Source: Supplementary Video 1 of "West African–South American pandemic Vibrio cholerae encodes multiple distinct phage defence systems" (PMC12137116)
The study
The authors work with pandemic V. cholerae strains of the West African–South American (WASA) lineage, which carry a prophage called WASA-1. They compare strains with and without particular genetic elements, and ask what these elements do when the bacteria meet phages, including the lytic vibriophage ICP1.

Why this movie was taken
To follow individual cells after ICP1 is added. Left panel, labelled WT: strain A1552, a Peruvian isolate that carries WASA-1. Right panel, labelled ΔWASA-1: the same strain with the prophage deleted. Exponentially growing cells of both were mixed with phage ICP1-2006 at a multiplicity of infection of 5 (about five phages per cell), put straight onto LB agarose and imaged at 37 °C with a 100× phase objective. There is no fluorescent marker; cells look dark on a grey background. One frame per minute, clock at top right (0 to 59 min), played at 5 frames per second. Scale bar 20 µm.

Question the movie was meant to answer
What happens to the cells of each strain over the hour after ICP1 is added, and does it differ with and without WASA-1?

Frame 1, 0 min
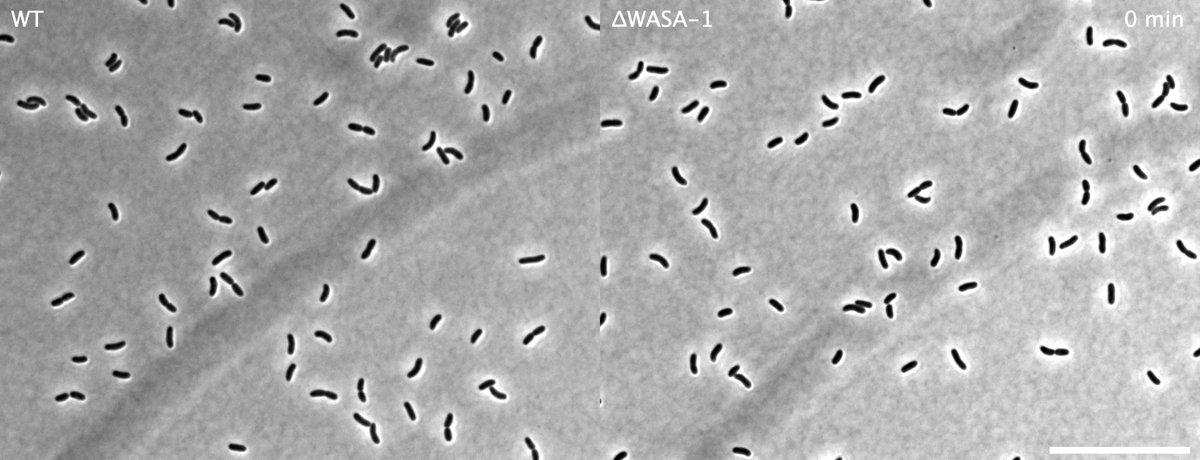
These are two exponentially growing populations of *Vibrio cholerae*, each just mixed with about five ICP1 phages per cell. They differ only in whether the chromosome carries the WASA-1 prophage. From other work, ICP1 is a tailed, strictly lytic phage that binds the O1 antigen of the lipopolysaccharide, injects its DNA, degrades the host chromosome, and turns the cell over to making virions before lysing it. At this dose, random adsorption would leave under 1% of cells uninfected if every phage bound, so nearly every cell should reveal its strain's response. Resident prophages often encode defences, and WASA-1 might block infection so that cells survive, or kill or halt the infected cell before phage matures. The movie can separate these outcomes by whether cells grow, stall or burst, and when.

At 0 min the two strains look alike. The cells are short, curved rods, uniformly phase-dark, so their envelopes are intact and their cytoplasm dense. Several in both panels are constricted at midcell or sit end to end as recent sisters, showing that division was under way when phage arrived. No cell is visibly lysed. Virions are too small to see here, so adsorption and injection, probably starting now, leave no visible trace yet.

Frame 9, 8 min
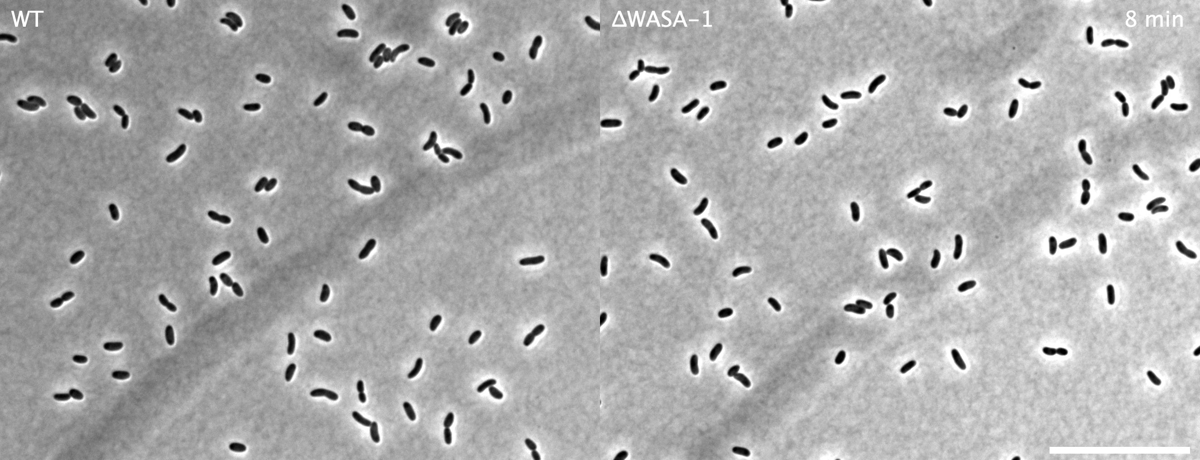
Most cells of both strains have stopped elongating, with or without WASA-1, but they are still enlarging sideways. *V. cholerae* growing fast on LB at 37 °C doubles in roughly 20 minutes, so cells should be about a third longer by now. Instead the typical isolated rod is no longer than at the start, or slightly shorter, while its apparent width has risen from about 0.8 to 1.1 µm in WT and to just under 1.0 µm in ΔWASA-1. Some sisters shift against each other, including a WT pair that swings from end-to-end to side-by-side.

A few rods behave differently: three isolated WT rods have lengthened by about a fifth and two ΔWASA-1 rods by about 15%, all staying slender. They share the agarose with the widening cells, so transfer or focus cannot explain the widening; infection probably does, by disturbing wall synthesis or turgor.

The shared response fits ICP1 having bound, injected and begun host takeover, and argues against WASA-1 simply blocking adsorption. WT widens a few minutes earlier, which may mean only that its infection was further along when imaging began. No cell has lysed.

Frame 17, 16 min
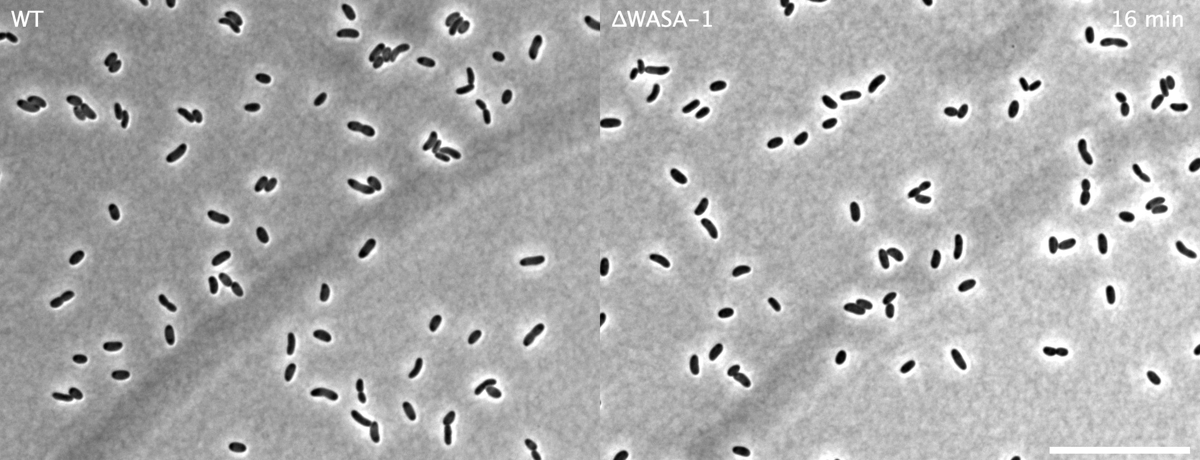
Infection holds most cells of both strains short and plump, while a minority escapes the arrest and divides. Sixteen minutes of unchecked growth would have lengthened these cells by roughly 70%. The typical isolated rod has instead kept its length and widened to about 1.2 µm, now equally in both strains, so the prophage still makes no clear difference to it. Some constricted pairs only hinge to a sharper angle, probably as old septa separate.

That cannot explain the slender minority. Three isolated WT rods have grown by half or more in area and are now pairs, and a WT rod at the field edge has become one too. In ΔWASA-1, two rods keep elongating and a third has folded into a pair. These cells probably received no phage DNA, or received it late.

All cells stay phase-dark, so their envelopes still retain the cytoplasm. In other work, ICP1 late genes, including structural and lysis genes, peak at about 16 min (PMC7567579). The plump ΔWASA-1 cells are probably at that stage; plump WT cells could be too, or could be held in a defence-induced block. The timing of envelope failure will be informative.

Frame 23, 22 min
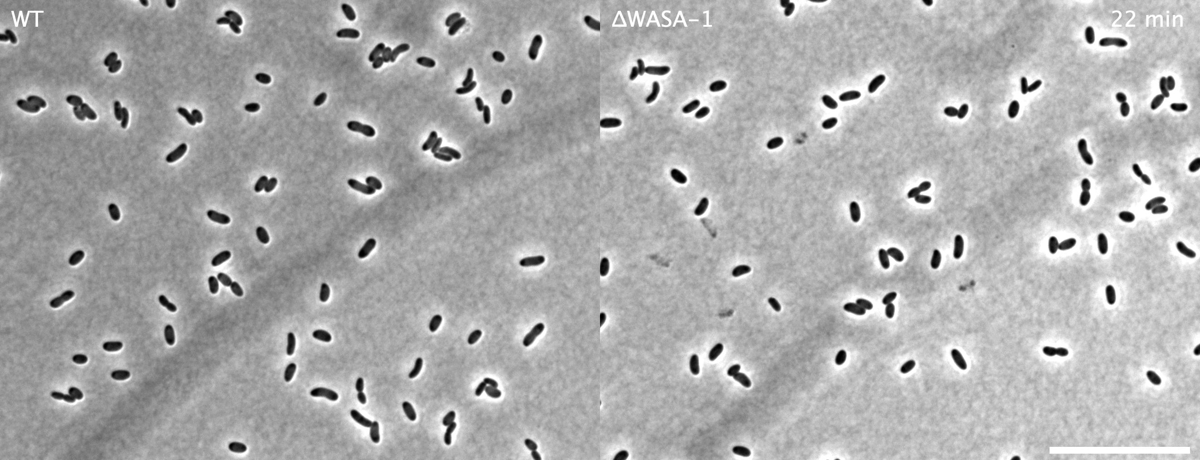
Lysis has begun, and the strains are starting to diverge. The first cell to go is, surprisingly, WT: at 18 min one plump member of a cluster of three vanishes within a minute and leaves only a faint residue. This probably is phage lysis, and would mean that WASA-1 protection is not absolute, but one cell cannot show whether it released virions. Two ΔWASA-1 cells burst by 21 min and three more by 22 min, less than a tenth of those in view. Each goes from dense, sharp-edged rod to faint, grainy ghost within one minute, after many minutes of slow widening but with no sudden swelling beforehand. That abruptness fits a timed lysis programme, in which holins permeabilise the inner membrane and endolysin cuts the wall. The timing suits the ICP1 cycle, about 20 minutes in other work (PMC7567579), so the ΔWASA-1 cells probably released progeny.

Close neighbours of burst cells stay dark, so each cell reaches the trigger on its own schedule.

The other WT cells remain whole. Most are plump and arrested, while the slender minority keeps elongating and dividing. WASA-1 may block or delay the cycle after host takeover; these few lyses cannot distinguish the two.

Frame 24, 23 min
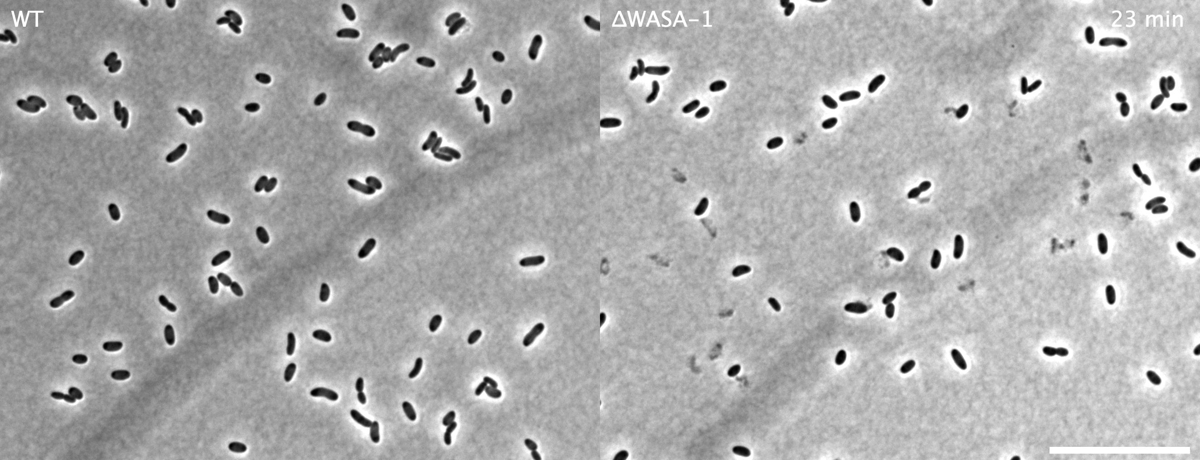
Lysis in ΔWASA-1 is accelerating into a near-synchronous burst: about sixteen more cells lose their contents in this single minute, against three in the minute before. This fits a cohort infected together, each cell running the same ICP1 clock, as holin probably reaches its trigger level at slightly different moments. A second round of infection by newly released virions could not account for it, because these would need another full cycle to lyse their neighbours.

Sister pairs show that the trigger acts per cytoplasm. In several touching pairs, one cell becomes a grainy ghost while its sister stays dense and sharp-edged, so those sisters must already be sealed from each other. In at least two other pairs, including one still pinched at midcell, both halves collapse within the minute, through either a shared cytoplasm or similar timing.

No WT cell lyses in this minute. Most remain plump and arrested, and the slender minority goes on growing. With lysis now widespread in ΔWASA-1, this strengthens the case that WASA-1 prevents or delays lysis in most cells, without yet showing that the arrested ones survive.

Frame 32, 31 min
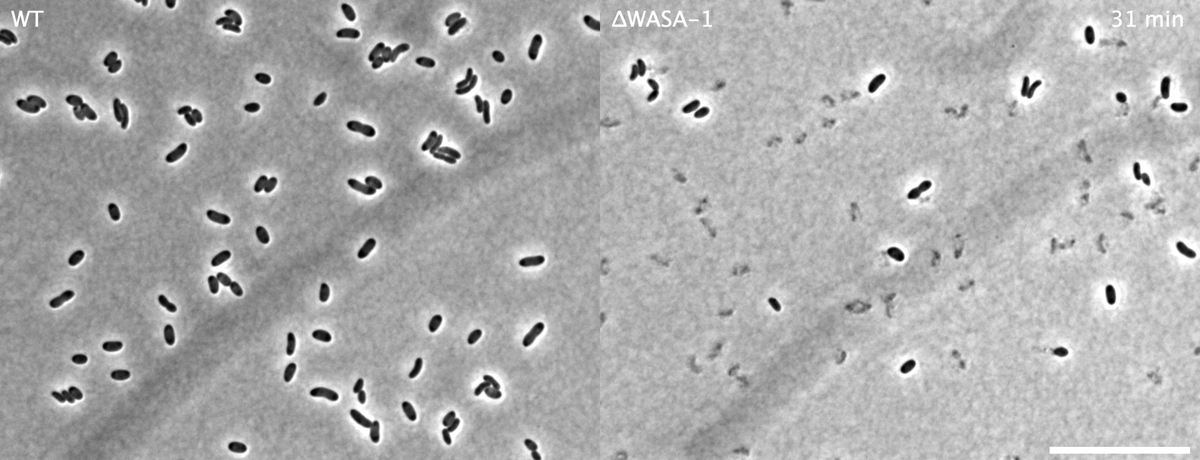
The ΔWASA-1 burst has run most of its course: more than half the cells still intact at 23 min have lysed, nearly all of them by 28 min, and then the rate falls to almost nothing. Each still goes abruptly from dense rod to grainy ghost, and the ghosts persist, probably as collapsed envelope. In other work ICP1 at five phages per cell postpones visible lysis of a culture for about 90 minutes through lysis inhibition, in which superinfecting phages restrain the holin (PMC7182436). Most cells here lyse on the uninhibited schedule.

About two dozen ΔWASA-1 cells remain dark. Most are plump and not elongating, so they were probably infected and are delayed, by late adsorption or lysis inhibition. Three lineages differ: each began as a single rod, has grown slender and is now a pair, so these founders probably escaped the first infection.

In WT no further cell lyses. Most stay plump and arrested, but about ten clusters are gaining length and new cells, often one slender sister multiplying beside a plump one. The contrast within pairs suggests that infection, rather than the surroundings, stops growth. WASA-1 probably interrupts the cycle before lysis in the plump cells, whose viability remains unknown.

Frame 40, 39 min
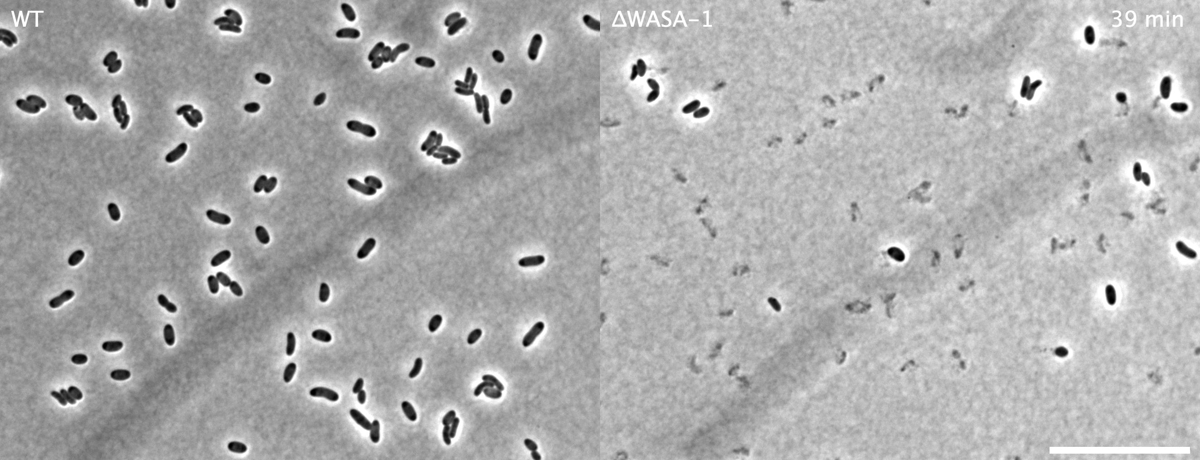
The ΔWASA-1 stragglers are still lysing, but only occasionally. Two isolated rods become ghosts between 33 and 34 min, then both halves of a rod pinched at midcell collapse together between 35 and 36 min. All three were already plump and not elongating before the first bursts. These events come only 12 to 15 min after those bursts, too soon for a full new ICP1 cycle, so they are probably late finishers from the original infection, through late adsorption or lysis inhibition.

The slender ΔWASA-1 lineages are now changing. At least two that had kept growing since the start begin to widen from about 35 min, as the first cohort did soon after phage was added. Virions released by their burst neighbours have probably infected them. About eighteen dense cells remain.

No WT cell lyses in this interval, so a simple delay of a few minutes is hard to sustain for the arrested majority, and a WASA-1-dependent block before lysis fits better. Meanwhile the slender WT clusters continue to divide without widening, as expected if few phages are released around them. Intact, phase-dark envelopes still do not prove that the plump cells are viable.

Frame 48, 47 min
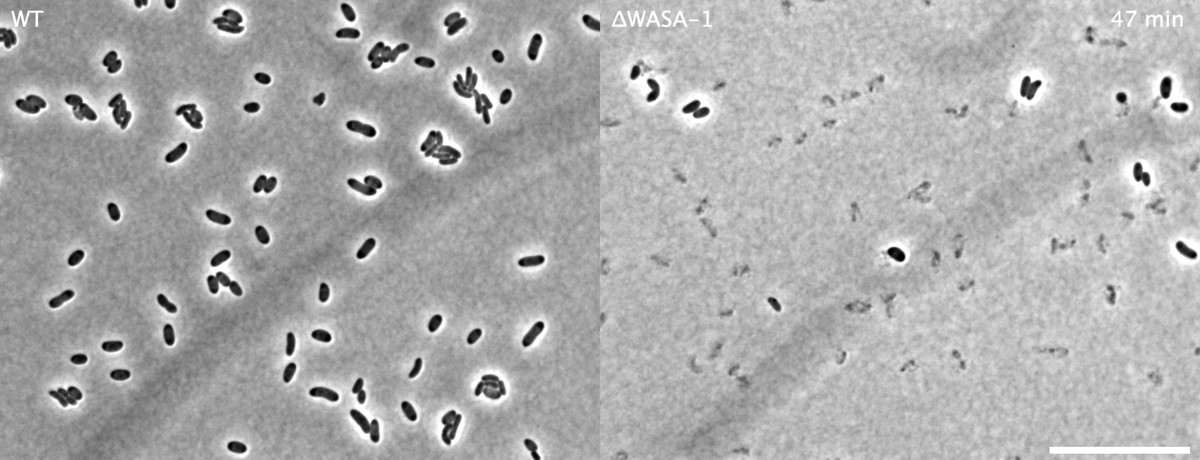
The delayed ΔWASA-1 cells keep lysing one at a time: an isolated rod collapses by 40 min, two more between 42 and 44 min, and one sister of a touching pair by about 46 min. One burst cell leaves a pale, hollow outline, so release of the cytoplasm need not dismantle the whole envelope at once. About fourteen cells remain dense.

These lyses come roughly 20 min or more after the first bursts, so timing alone no longer excludes a cycle begun by released virions. But the three rods that lysed without a dark sister had been plump and not elongating since before those bursts, which favours infection at the start, followed by slow progress or by lysis inhibition that is now failing. The three ΔWASA-1 lineages that grew earlier are all plump by now, so probably infected later, and still intact.

In WT, the slender clusters gain length and new cells; one group descended from an isolated rod has more than tripled in area since 0 min, doubling about every 26 min. This is growth, not old septa letting go. The isolated rods stay plump and arrested. One small cell, which never widened much, becomes angular, perhaps losing volume. No WT cell turns into a ghost in this interval.

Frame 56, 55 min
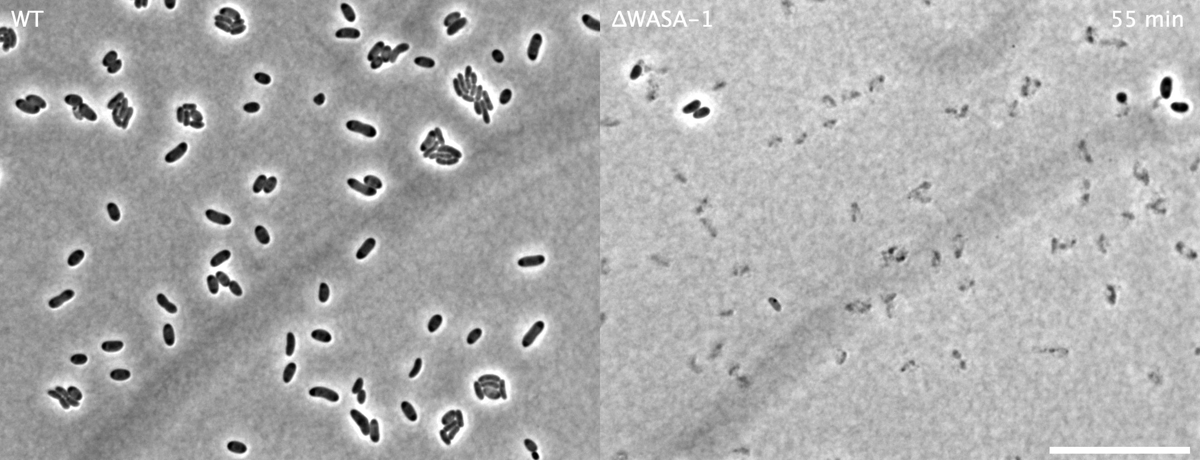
The remaining ΔWASA-1 cells are failing faster: seven of about fourteen collapse into ghosts by 53 min, four of them in the single minute from 48 to 49. Five of the seven belong to the three lineages that had first grown as slender rods and then widened. A V-shaped one collapses whole at 49 min; two pairs each lose one sister at 49 min, and the second at 51 and 53 min. Coming 25 to 32 min after the main burst began, with growth, widening and lysis in that order, these deaths fit a second ICP1 cycle started by released virions. The other two had been plump throughout, so delayed first infections or failing lysis inhibition suit them better. One of the seven survivors, a small rod, pales without bursting, perhaps through slow leakage.

No WT cell lyses in this interval. Isolated plump rods stay dense, so their block outlasts most of the ΔWASA-1 stragglers. The WT clusters keep multiplying and their cells stay slender; two neighbouring groups have grown until they touch. Growing cells therefore fare oppositely in the two fields, probably because arrested WT neighbours release few infectious virions while bursting ΔWASA-1 neighbours release many.

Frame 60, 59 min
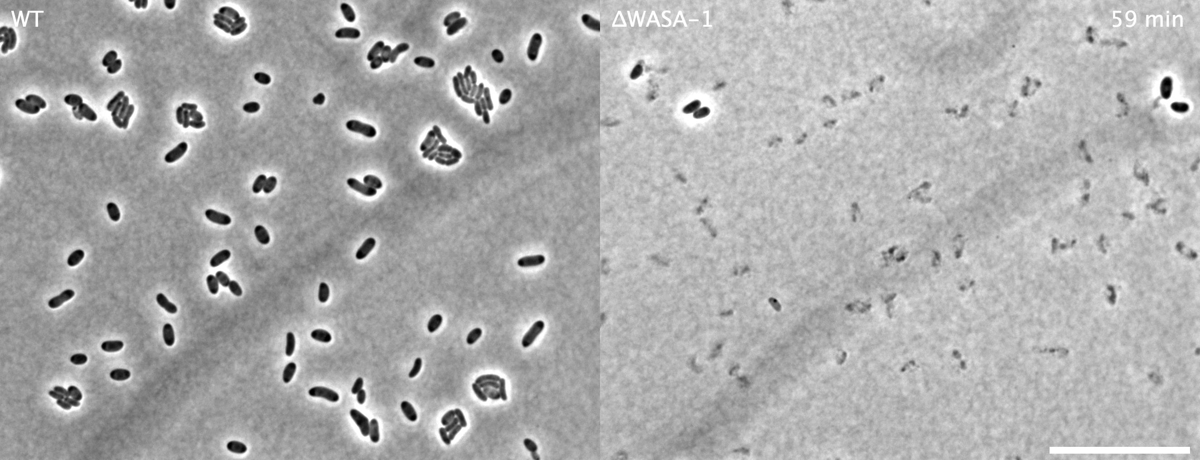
ΔWASA-1 is nearly exhausted as a population: one more cell, small and rounded beside an already burst neighbour, collapses into a ghost between 57 and 58 min. Six cells keep their outline, five dense and one the rod that paled earlier. None is multiplying, so nothing indicates resistance. This last cell had been rounded and arrested since the first wave, so a delayed first infection is more likely than a new one.

In the same minute one arrested WT cell, half of a pair at the field edge, abruptly loses its density after shrinking to a dark, rounded body, leaving a pale remnant beside an intact sister. With the cell lost at 18 min, that makes two WT losses among nearly ninety starting cells. Arrested WT cells can therefore still lyse or fail, but rarely within the hour.

The other WT rods stay plump and dense, and about ten WT clusters of slender cells are compact microcolonies or multiplying groups. Over the hour, most cells of both strains stop elongating, but only cells without WASA-1 lyse en masse. The prophage therefore probably acts after infection begins, interrupting ICP1 before lysis, as in abortive infection. Plating and phage-yield measurements would show whether arrested WT cells are dead and whether they make virions.

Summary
ICP1 stops elongation in most cells of both strains, but only cells without WASA-1 go on to burst in large numbers. By 16 min typical isolated rods have kept their length and widened from about 0.8 to 1.2 µm, consistent with phage takeover of the host. ΔWASA-1 cells first lyse at 21–22 min, and most collapse by 28 min, each abruptly, as expected of a timed holin–endolysin programme. Stragglers burst until 58 min, leaving five dense cells and one pale one.

Most WT cells stay plump, phase-dark and arrested to 59 min. Two are exceptions: one vanishes abruptly at 18 min, before any ΔWASA-1 cell, and one at the field edge pales abruptly at 58 min. A minority, roughly twelve of nearly ninety starting WT cells, stays slender, doubles about every 26–28 min where measured, and founds about ten growing clusters. In ΔWASA-1 three rods also grow and divide at first, but their descendants widen after their neighbours burst and lyse at 49–53 min.

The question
The movie clearly shows that the strains differ. ΔWASA-1 cells are intact at 16 min, mostly ghosts at 31 min and nearly all ghosts at 59 min. WT cells mostly arrest without lysing, while a minority proliferates.

The mechanism is only partly answered. Arrest without lysis suggests that WASA-1 stops ICP1 after infection begins. Other work agrees: the WASA-1 operon *wonAB* is necessary and sufficient for protection, inhibits growth as a form of abortive infection, and leaves infected cells with few capsids and no detectable infectious particles (PMC12409358). The movie itself does not show which gene acts, whether arrested cells are dead, or whether they make virions. Phage-free and complemented controls are absent.

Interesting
1. Dividing WT cells probably escaped the first infection. If so, one uninfected cell in about seven implies roughly two infecting phages per cell, not five. They keep growing probably because arrested neighbours release few phages; the fate of the ΔWASA-1 growers supports this. Growth is certain, its cause is not, and recovery after infection is an alternative. Labelled ICP1 DNA would show whether founders were infected.

2. Late ΔWASA-1 lysis has two probable sources. Cells plump from the start look like delayed first infections or lysis inhibition. The three lineages that grew, widened and lysed 25–32 min after the main burst began look like a second ICP1 cycle. I am fairly confident of the sequence, less of its cause. Anti-phage serum added after adsorption should spare the growers only.

3. Plumpness may mark infection: arrested cells of both strains widen by about half within 16 min, while growing cells beside them stay near 0.9 µm. This would place WASA-1's action after an early phage effect on the envelope or wall synthesis. WT widens some four minutes earlier, perhaps only because its infection was further along at the first frame; that could also explain the early WT loss. Phage-free controls and wall-synthesis labelling would test it.

